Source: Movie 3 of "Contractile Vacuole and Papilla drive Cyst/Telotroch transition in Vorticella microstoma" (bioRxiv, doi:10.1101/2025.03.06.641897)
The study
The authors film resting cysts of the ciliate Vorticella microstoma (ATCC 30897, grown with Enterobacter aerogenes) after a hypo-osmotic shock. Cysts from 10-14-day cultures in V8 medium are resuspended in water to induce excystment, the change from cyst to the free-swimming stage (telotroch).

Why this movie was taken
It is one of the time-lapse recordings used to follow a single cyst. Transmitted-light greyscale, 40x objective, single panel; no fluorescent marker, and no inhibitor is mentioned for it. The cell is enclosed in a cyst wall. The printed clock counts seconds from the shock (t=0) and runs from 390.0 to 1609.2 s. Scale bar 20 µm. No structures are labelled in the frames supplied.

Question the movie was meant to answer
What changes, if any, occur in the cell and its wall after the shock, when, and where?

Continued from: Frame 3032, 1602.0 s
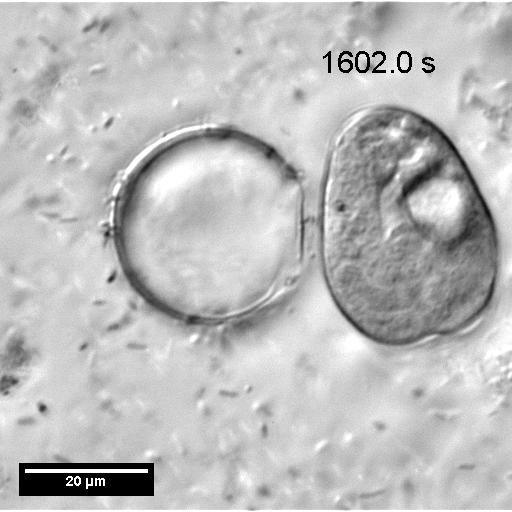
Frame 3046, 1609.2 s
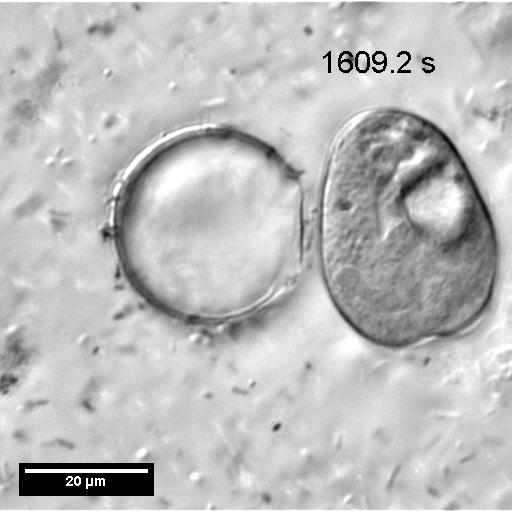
The freed cell stays beside its empty casing and still does not discharge its contractile vacuole. Its ovoid outline, about 37 by 27 µm, barely changes. The vacuole is roughly 10 µm across and perhaps slightly fuller, and no collapse shows between 1602 and 1609.2 s, about 67 s since the last discharge seen at 1542 s. A 10 µm sphere holds about 520 fL, or about 8 fL for each second of waiting. That lies within the 5-10 fL per second handled before exit, so the large vacuole needs only a withheld discharge, not faster water entry or merging with other spaces.

The pale channel beside the vacuole narrows along its inner arm, and nearby granules shift by about 1 µm, so the cytoplasm is probably still rearranging. The indentation at the far end persists, spanned by a thin contour. The cell does not swim away, so it is not yet an evident telotroch. Ciliary beating is too fast to judge from frames seconds apart, so its absence here means little.

The casing remains round and open, with its straight line fixed across the gap. More than 26 minutes after the shock, the cell left through a local wall failure within about a minute, from notch to release.

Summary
A *Vorticella* resting cyst is a live cell inside a stiff secreted wall. In water, osmotic inflow is probably countered by the contractile vacuole. The cyst stayed sealed and about 32 µm across until about 1480 s, with size changes only at refocusing. Vacuole pulses were probable from about 520 s and clear from 659 s; 37 discharges followed by 1542 s. The interval ran from about 25 s (660-790 s) to 46 s (973 s), then shortened to 14-17 s (1200-1440 s) while peak width rose from under 4 to 6-7 µm. Export thus rose from about 1 to 8-10 fL per second, then fell to about 5 fL per second as intervals lengthened to 24-46 s. Each late discharge briefly filled a branched channel leading toward the flattened arc, probably cytopharynx and forming oral cavity.

The margin bulged from about 1480 s, and a notch appeared by 1532 s. The cell then squeezed through a narrow opening, apparently with its oral region trailing: about half was outside by 1578 s and all by 1587.6 s. Its volume stayed roughly constant, so this was transfer, not swelling. At 1609.2 s it was an ovoid beside its empty casing, holding a roughly 10 µm vacuole and not swimming away.

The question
The movie answers when and where clearly, but why only partly. Inside the sealed cyst, the main changes are an accelerating vacuole (812.4, 1165.2 and 1311.6 s frames) and a channel that fills as it empties (1179.6 to 1542 s). Cell and wall then deform opposite the flattened arc (1480-1511 s), and the wall fails there (notch by 1532 s; neck at 1578 s). The 1609.2 s frame confirms a local opening in a casing that is otherwise still round. The authors' two other recordings show the same sequence: pulses, a local bulge opposite the oral region, passage through a neck and a round empty casing.

The first 390 s and an unshocked control are absent, so the movie cannot show that the shock caused these changes. Nor can it separate pressure, enzymatic softening and active pushing, or show a swimming telotroch.

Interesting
1. The vacuole keeps discharging until after the wall opens. In *Colpoda*, pulsation stops and a non-pulsating excystment vacuole expands until the wall ruptures (PMC4070682). Here the vacuole slows from 14 to 46 s before and during the bulge, so retained water might still help. I am sure of the slowing, not of its role. Vary external osmolarity and compare discharge interval with bulge onset.

2. Discharge pauses from exit onward: none is seen for 67 s after 1542 s. Another of the authors' recordings also shows the vacuole enlarging after release without visible collapse, but in the other it appears to resume cycling sooner, so the pause varies. Squeezing might block the cytopharynx. Follow several freed cells for longer.

3. The empty casing keeps its original 32 µm outer diameter, suggesting a weak site rather than softening throughout. A thin contour caps the emerging cell and a straight line later spans the gap; these may be an inner layer and its remnant, or a lid. Confidence is moderate for the weak site and low for the layer. Indent sealed and empty walls, and label wall and membrane separately during exit.

